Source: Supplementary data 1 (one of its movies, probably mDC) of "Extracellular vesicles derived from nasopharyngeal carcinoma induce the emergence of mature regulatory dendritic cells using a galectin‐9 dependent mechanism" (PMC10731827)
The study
The authors grow dendritic cells (DCs) from human blood monocytes, with or without small extracellular vesicles from the C15 nasopharyngeal carcinoma xenograft (C15SEVs), and test the cells' phenotype, function and migration.

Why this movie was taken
It belongs to a chemoattraction assay comparing three DC types in a C15SEV gradient. The file has no specific caption. The green signal suggests control mature DCs (mDC, matured with TNF-alpha and IL-1beta, labelled with the dye DiO), but this is inferred; vesicle-exposed DCs (DiI) and tolerogenic DCs (DiD) were filmed too. Cells sit in collagen in the channel of a chemotaxis slide. By the methods, C15SEVs (5 µg/mL) were added only to the right chamber; no label in the frames confirms the orientation. Single panel, 10x objective, about one image per 5 min; the clock runs from 0 to 5 h 57 min. Tracks were made in Imaris; line colour gives time, violet early to red late. Scale bar 300 µm.

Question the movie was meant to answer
Do these cells move in a C15SEV gradient, and if so, is there any preferred direction?

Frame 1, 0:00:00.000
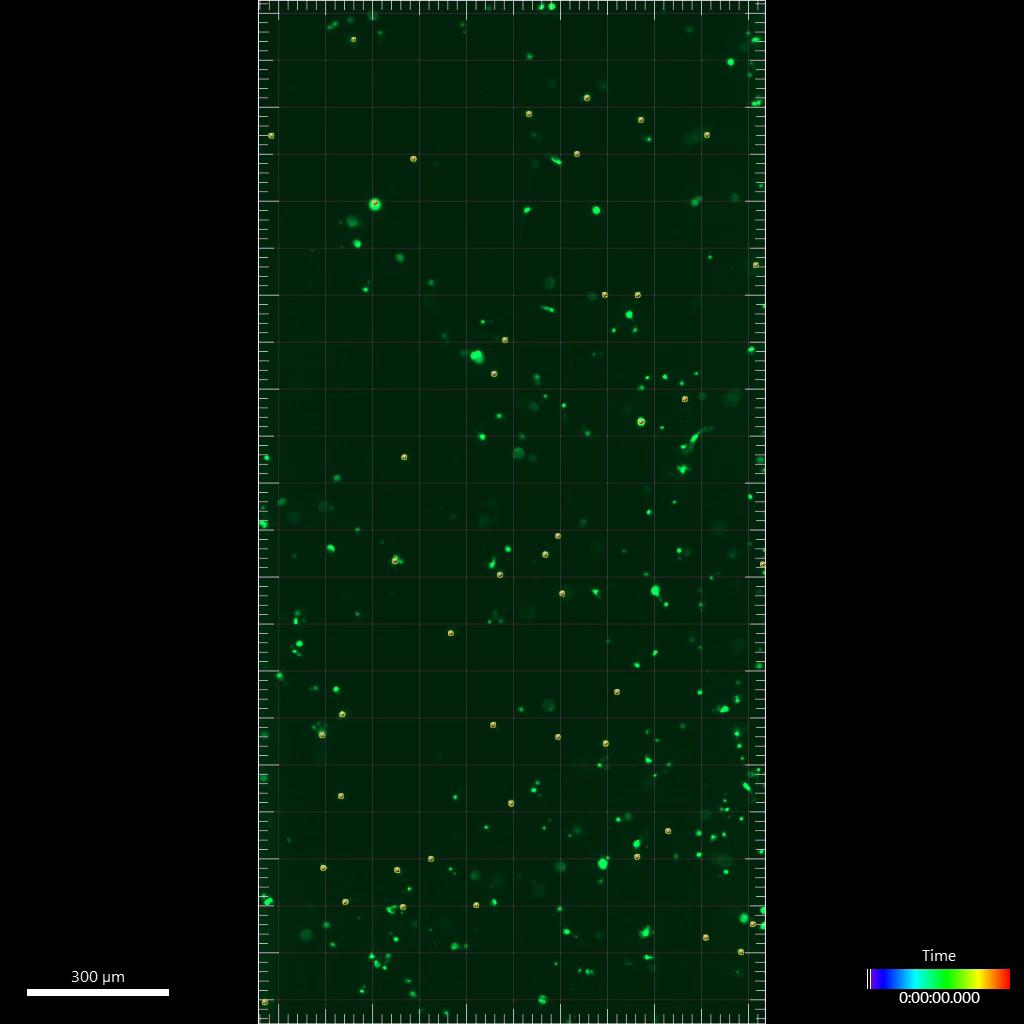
Dendritic cells, probably control mature DCs carrying the membrane dye DiO, are embedded in a collagen channel about 1 mm wide between two reservoirs, one of which should hold C15 tumour vesicles. Mature DCs normally crawl through such matrices in an amoeboid way: actin pushes the front forward, myosin II squeezes the rear, and adhesion to the fibres is weak. In other work, CCR7 steers them along CCL19/CCL21 gradients toward lymph nodes. The experiment asks whether vesicles, or factors they carry, also steer these cells, or merely leave them wandering at random. Vesicles diffuse slowly compared with chemokines, so the gradient may still be forming.

At time zero the cells are scattered singly or in small groups. Most look compact and round, as expected soon after embedding, while a few are already elongated, suggesting early spreading or polarity. Faint, broad discs are probably cells at other depths in the gel, and the smallest bright points may be fragments or dye aggregates rather than whole DCs. Labelled objects are already denser toward one side and one end of the channel, so this unevenness reflects loading and cannot count as attraction. No tracks exist yet, so motility and direction remain unknown.

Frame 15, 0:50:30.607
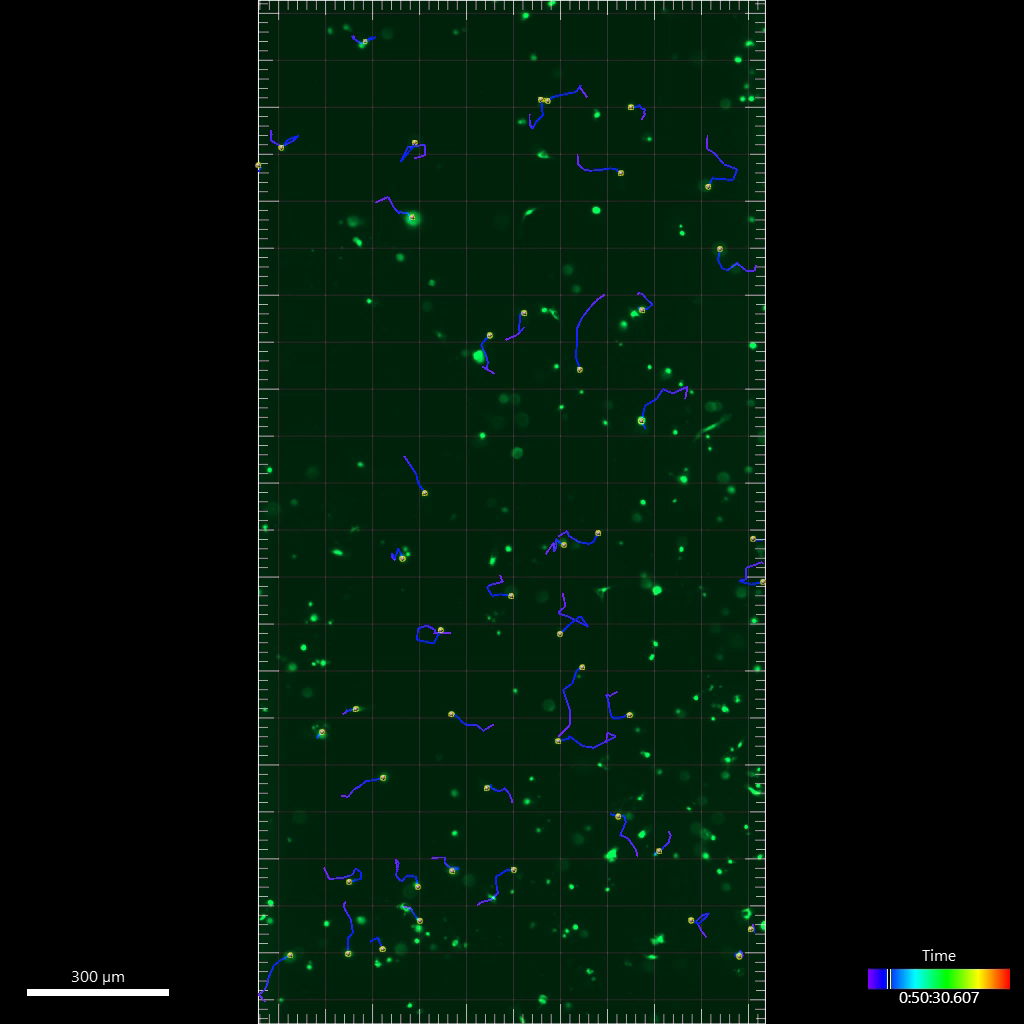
The dendritic cells are already crawling within the first 50 minutes, but their directions look exploratory rather than guided. The longest tracks cover roughly 150 µm or more, about 3 µm/min, a pace in line with amoeboid DC migration in collagen. One large, brightly labelled cell carries its whole body some 80 µm, so this is genuine translocation. Other bright, rounded cells stay almost in place, which argues against bulk gel drift. They may be unpolarized, trapped or dying.

Many cells run fairly straight for several images, then turn sharply, and one nearly closes a loop. Probably each actin-rich front persists briefly before collapsing or re-forming elsewhere, perhaps where pores or fibres obstruct it. Neighbours head in opposite directions, and displacements toward and away from the presumed vesicle chamber roughly balance. No attraction is evident yet, though a slowly forming gradient could still matter. Only selected cells are tracked, so the motile fraction remains unknown.

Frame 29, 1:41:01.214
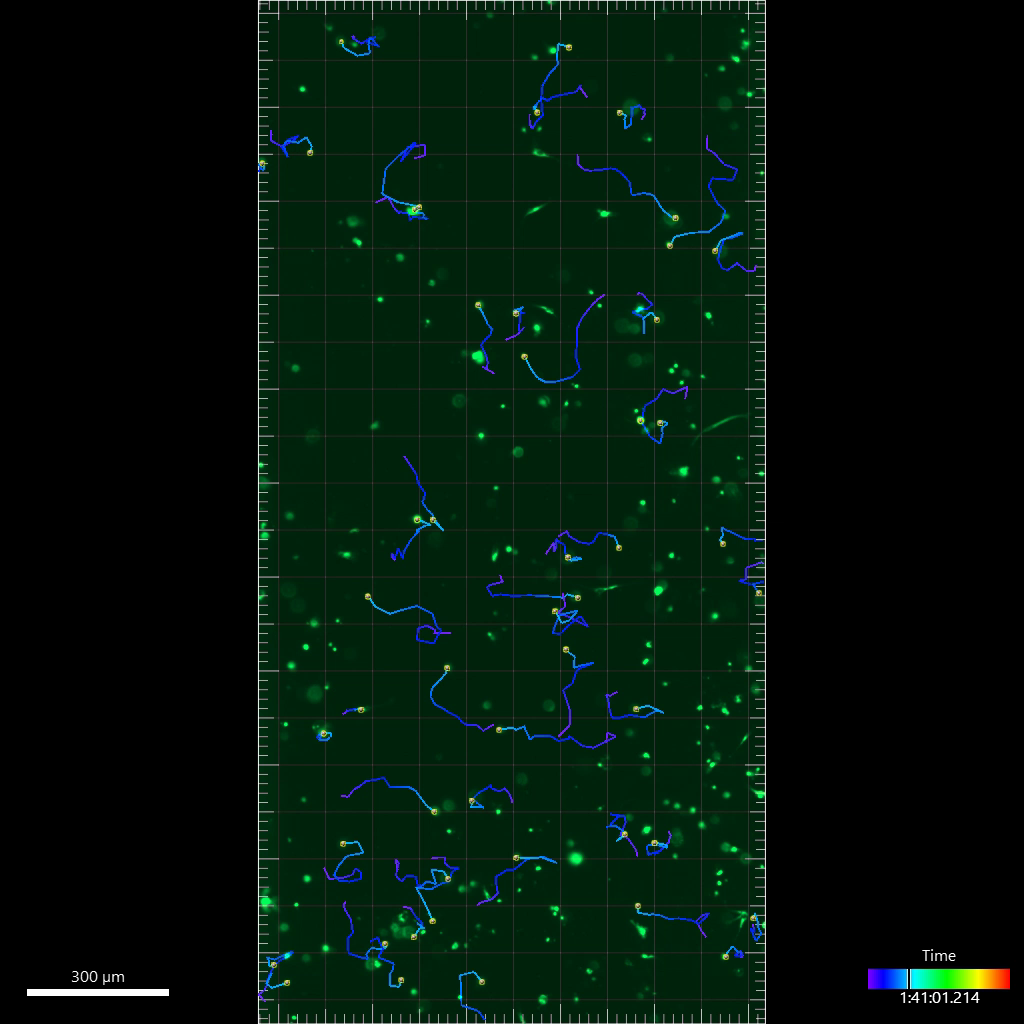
The dendritic cells keep up a steady search of the collagen, with no sign that 100 minutes of exposure has begun to align them. The fastest still cover about 150 µm in 50 minutes, near 3 µm/min. The cell that had almost closed a loop now runs about 170 µm away from the presumed vesicle chamber, while others run 115-140 µm toward it. Several double back, and one sweeps through a broad U-turn. Runs with unbiased turns suggest that polarity arises inside each cell, probably through actin feedback at the front, rather than from an external cue. A gradient too weak or too late to read remains possible.

Movement is also intermittent. The large bright cell that travelled earlier edges forward about 25 µm, deforms and turns back, ending within 20 µm of its starting point. A neighbour crawls up to it, so that their markers touch now, perhaps as a brief contact if they share a depth. A long, thin cell holds one end in place while the other reaches out some 30 µm, stretching it well past 100 µm, as if anchored to fibres at the fixed end. One untracked bright cell moves about 75 µm, so the tracks miss some motile cells.

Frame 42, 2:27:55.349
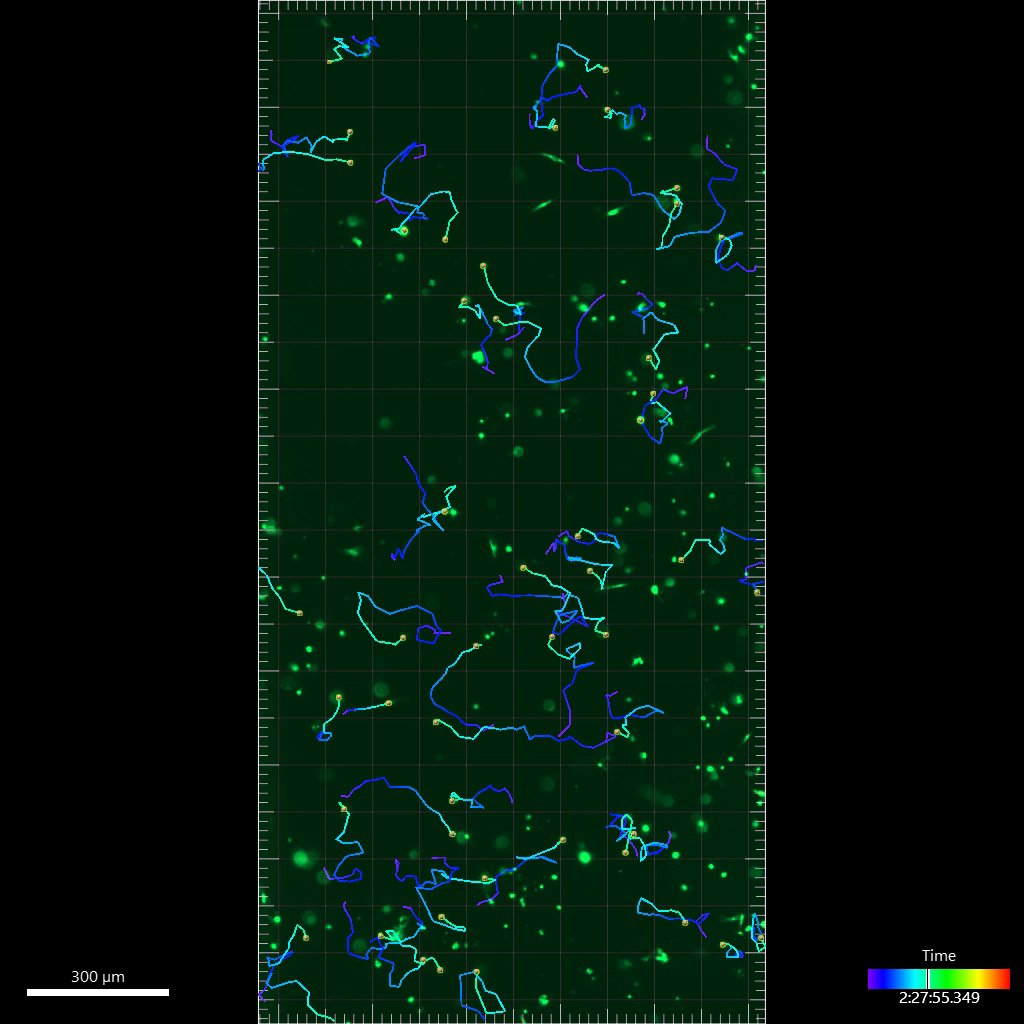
The dendritic cells keep searching, and some switch between confinement and running, which suggests they turn polarity on and off rather than forming fixed fast and slow classes. A cell that had been circling on the spot sets off and ends about 80 µm away, and another previously confined cell ends some 110 µm away. The large bright cell separates from its neighbour and the two move apart: it backs off about 50 µm, mostly along the channel, so its earlier halt was only a pause. The long, thin cell keeps one end almost where it was while the other draws in by roughly 60 µm, leaving it about half as long; one end probably stayed attached to the fibres while actomyosin contraction pulled in the other.

Direction remains unsettled. The former looping cell reverses and heads back toward the presumed vesicle chamber, and a cell near the opposite edge covers nearly 190 µm that way, about 4 µm/min. Yet another keeps going away for about 130 µm. Moves toward the vesicles slightly outnumber the rest, mainly in the far half, where cells at the edge are seen only if they move inward. Cells nearer the presumed source go both ways, so chemotaxis is not established.

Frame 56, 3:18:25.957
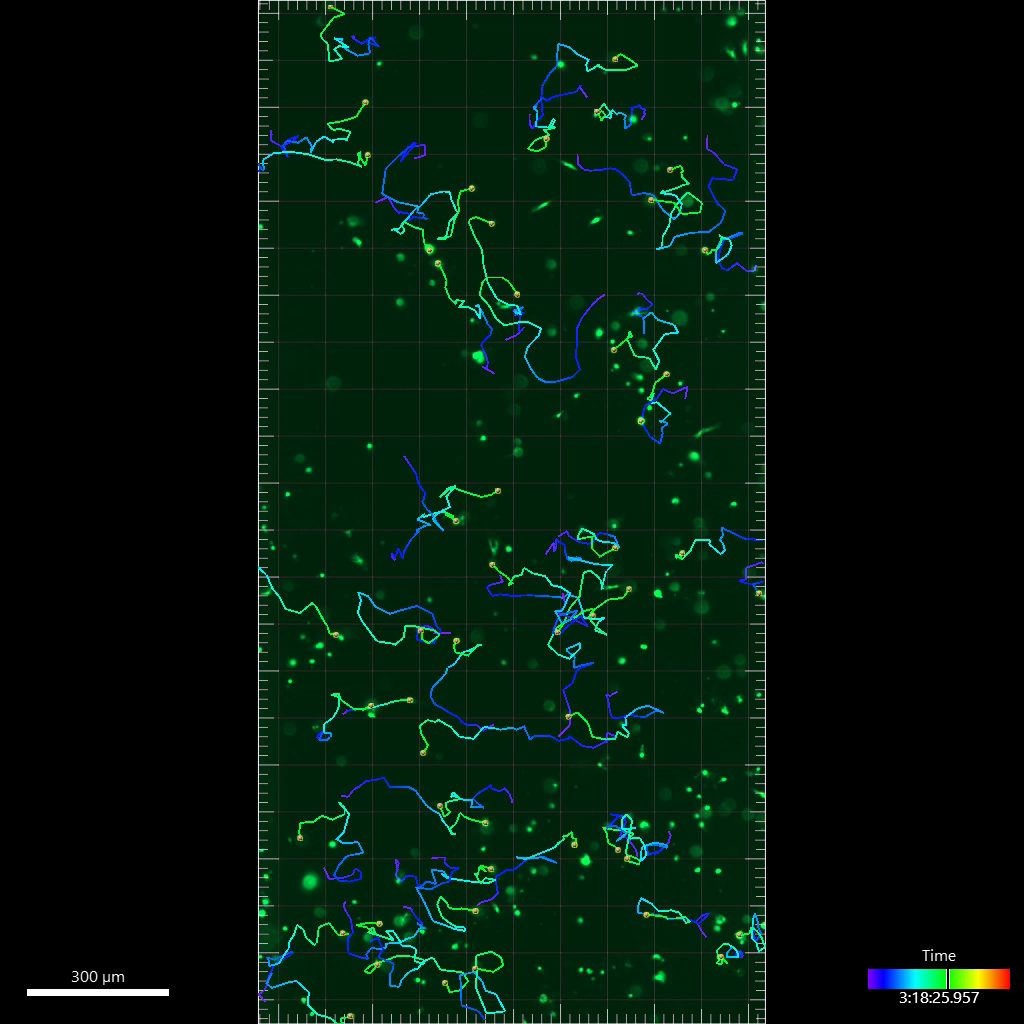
The dendritic cells stay motile past three hours, but they spend much of that movement retracing ground, as expected from a search without a compass. The cell followed since its early loop has returned to within about 50 µm of where it began, despite a path of several hundred micrometres. The cell that had made a steady 190 µm run toward the presumed vesicle chamber now gains only about 40 µm, while the long-distance cell heading the other way turns sideways along the channel. Runs in either direction therefore fade, probably as the polarized front loses persistence.

The earlier slight excess toward the vesicles does not hold: several cells nearer the presumed source move 70–100 µm away, while several in the far half move toward it. A few cells double back close to their own tracks, or enter a neighbour's, perhaps because existing gaps in the collagen are easier to squeeze through; chance crossings are equally possible.

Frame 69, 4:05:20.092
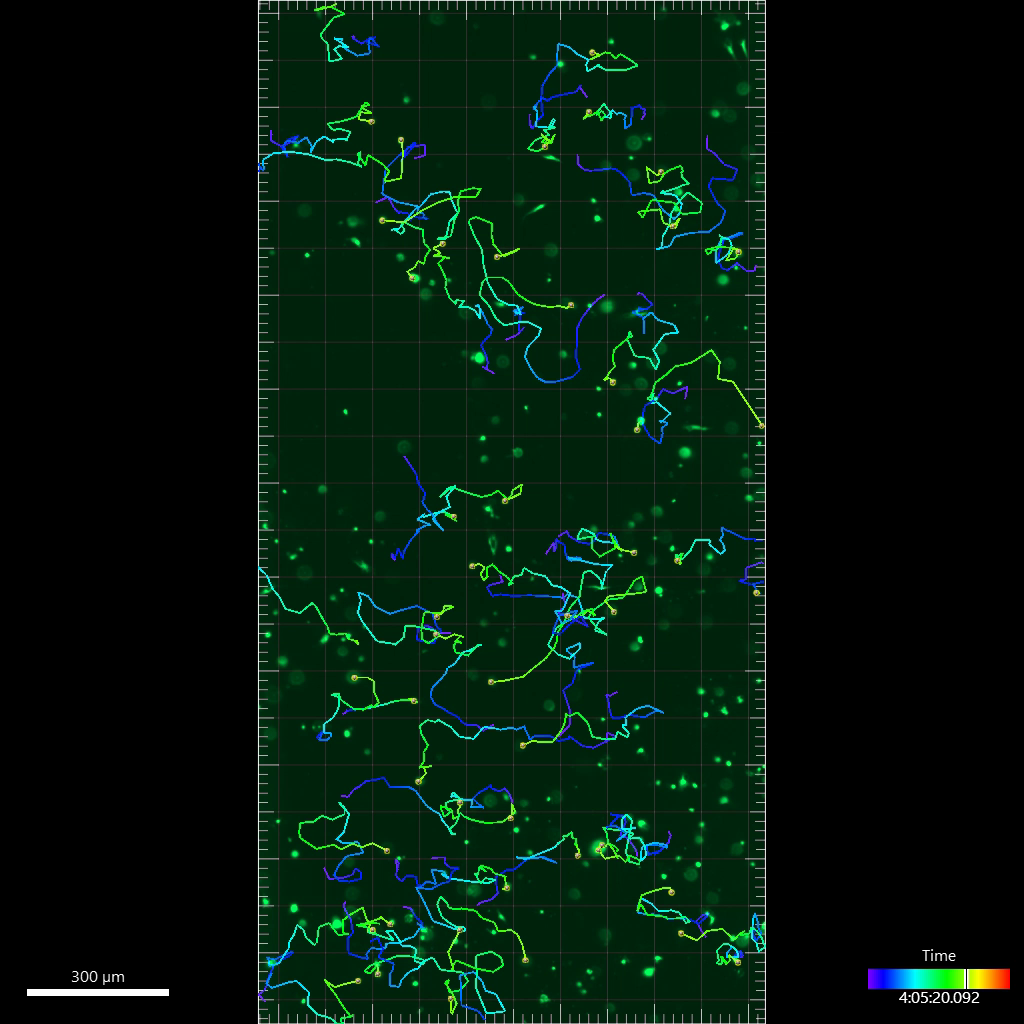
The dendritic cells still choose directions independently after four hours, with long runs both ways. One turns back and follows a path of about 200 µm, ending away from the presumed vesicle chamber and partly along its old route, and another leaves a crowded patch for a similar distance. Meanwhile a cell in the far half reverses and runs about 180 µm toward the chamber. Such renewed runs suggest the cells can still rebuild a polarized front after turning, so weak motility does not explain the lack of bias.

The longest apparent advance toward the vesicles ends in a step of about 100 µm within some 7 minutes, far above the usual pace; a tracking mislink is possible.

Vesicles of about 100 nm would probably spread only a few hundred micrometres by now, so cells nearest the source should sense them first. There, several circle locally and one moves about 125 µm away, giving no support for attraction. The large bright cell that had paused earlier covers another 70 µm, mostly along the channel, whereas a second large cell in mid-channel has not moved since the start.

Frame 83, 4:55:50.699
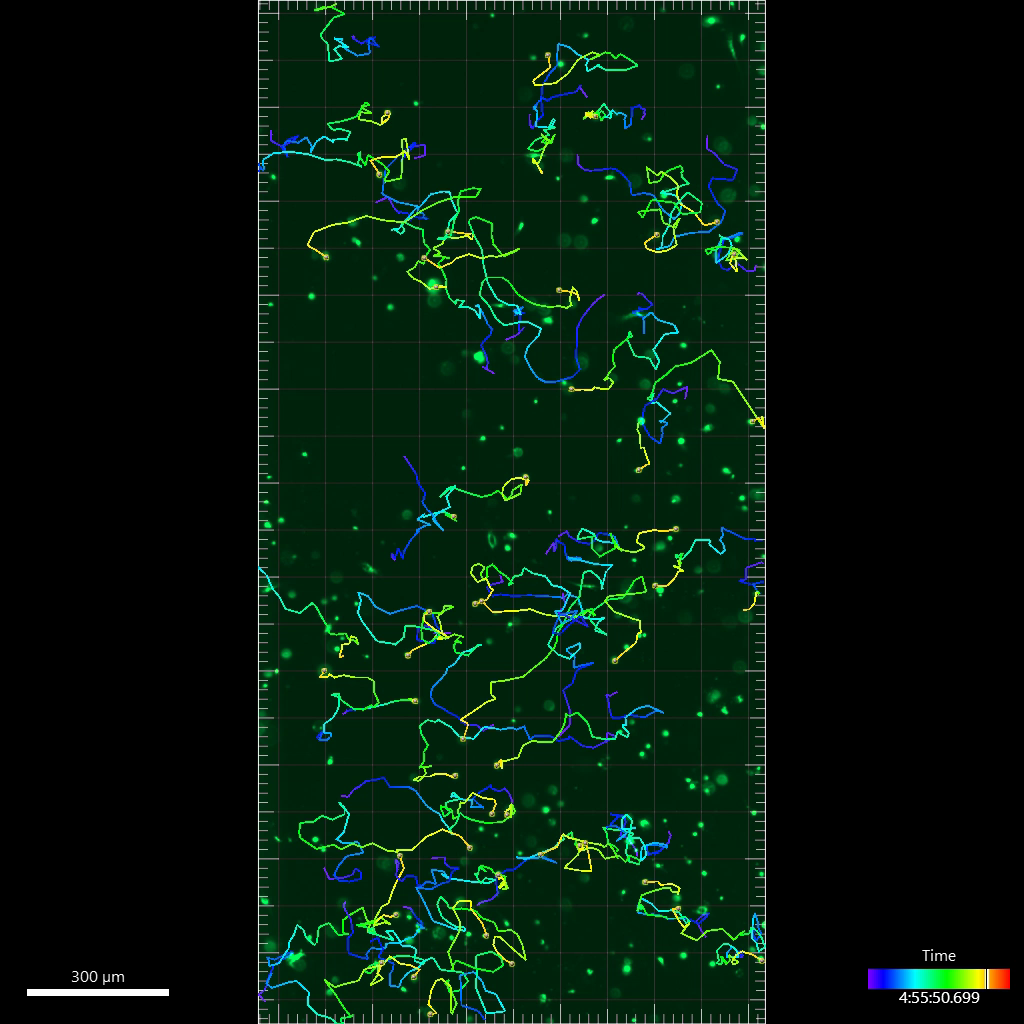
The dendritic cells have not slowed noticeably after nearly five hours, and some now show that a polarized front can last for more than an hour in either direction. The cell that had left the crowded patch, running away from the presumed vesicle chamber, crawls another 180 µm of path, now mostly along the channel. The far-half cell heading toward the chamber gains about 180 µm more before bending aside. Such opposed persistence fits internally maintained polarity, probably actin flow reinforcing the front, better than a shared external cue.

Several other long moves lead away, including two of roughly 155 and 190 µm, while a few cells advance 75–90 µm toward the source. This could hint at repulsion, but the earlier opposite excess faded, so chance imbalance is likelier.

The track that jumped to the source-side edge now barely moves there, consistent with a mislink onto another object, though arrest is possible. Another track that had sat on a motionless bright object near the source leaves it by some 85 µm while the object stays put, so it may have switched cells, or a second cell may have crawled out from above or below. The static large mid-channel cell still has not moved.

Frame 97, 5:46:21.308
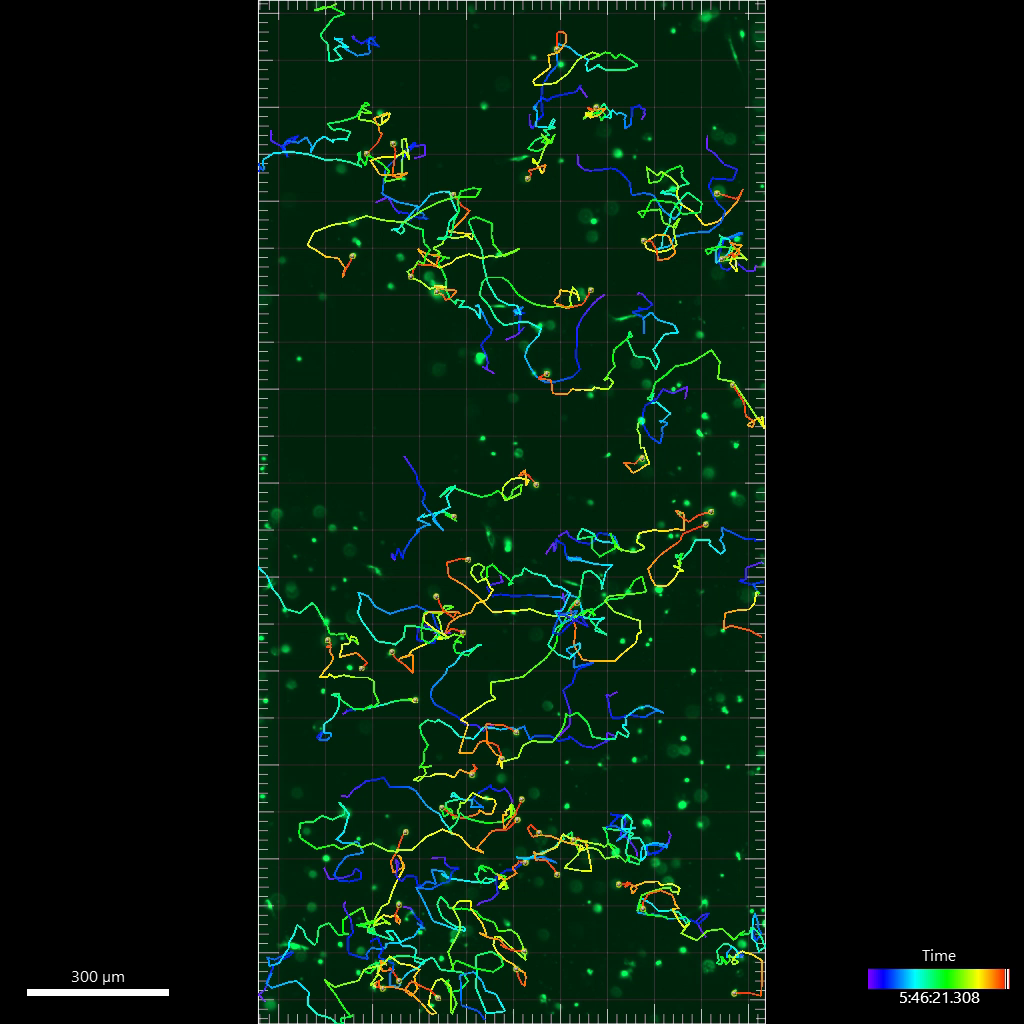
The dendritic cells are still crawling efficiently after almost six hours, but they search the gel without converging on the presumed vesicle chamber. Runs within the half nearer the chamber illustrate this. One cell curves away from it and along the channel, ending about 145 µm off in ground already crossed by others, while two closer to the source advance roughly 75 and 105 µm toward it and finish only some 30 µm apart. Elsewhere several cells move 50–100 µm away, and others loop in place.

The object tracked at the source-side edge now backs out about 90 µm close to its incoming path, so permanent arrest is ruled out; the earlier jump may still be a mislink. Two mid-channel tracks nearly meet, then separate, suggesting only brief contact if the cells share a depth.

In other work, nasopharyngeal carcinoma vesicles carry CCL20 and can recruit regulatory T cells (cited in PMC7402843). Its receptor CCR6 helps draw immature DCs, whereas maturation switches DCs toward CCR7 (PMC3442995). That could explain undirected motility here, but receptors and gradient are unseen, and excluding a weak bias would need all tracks and a vesicle-free control.

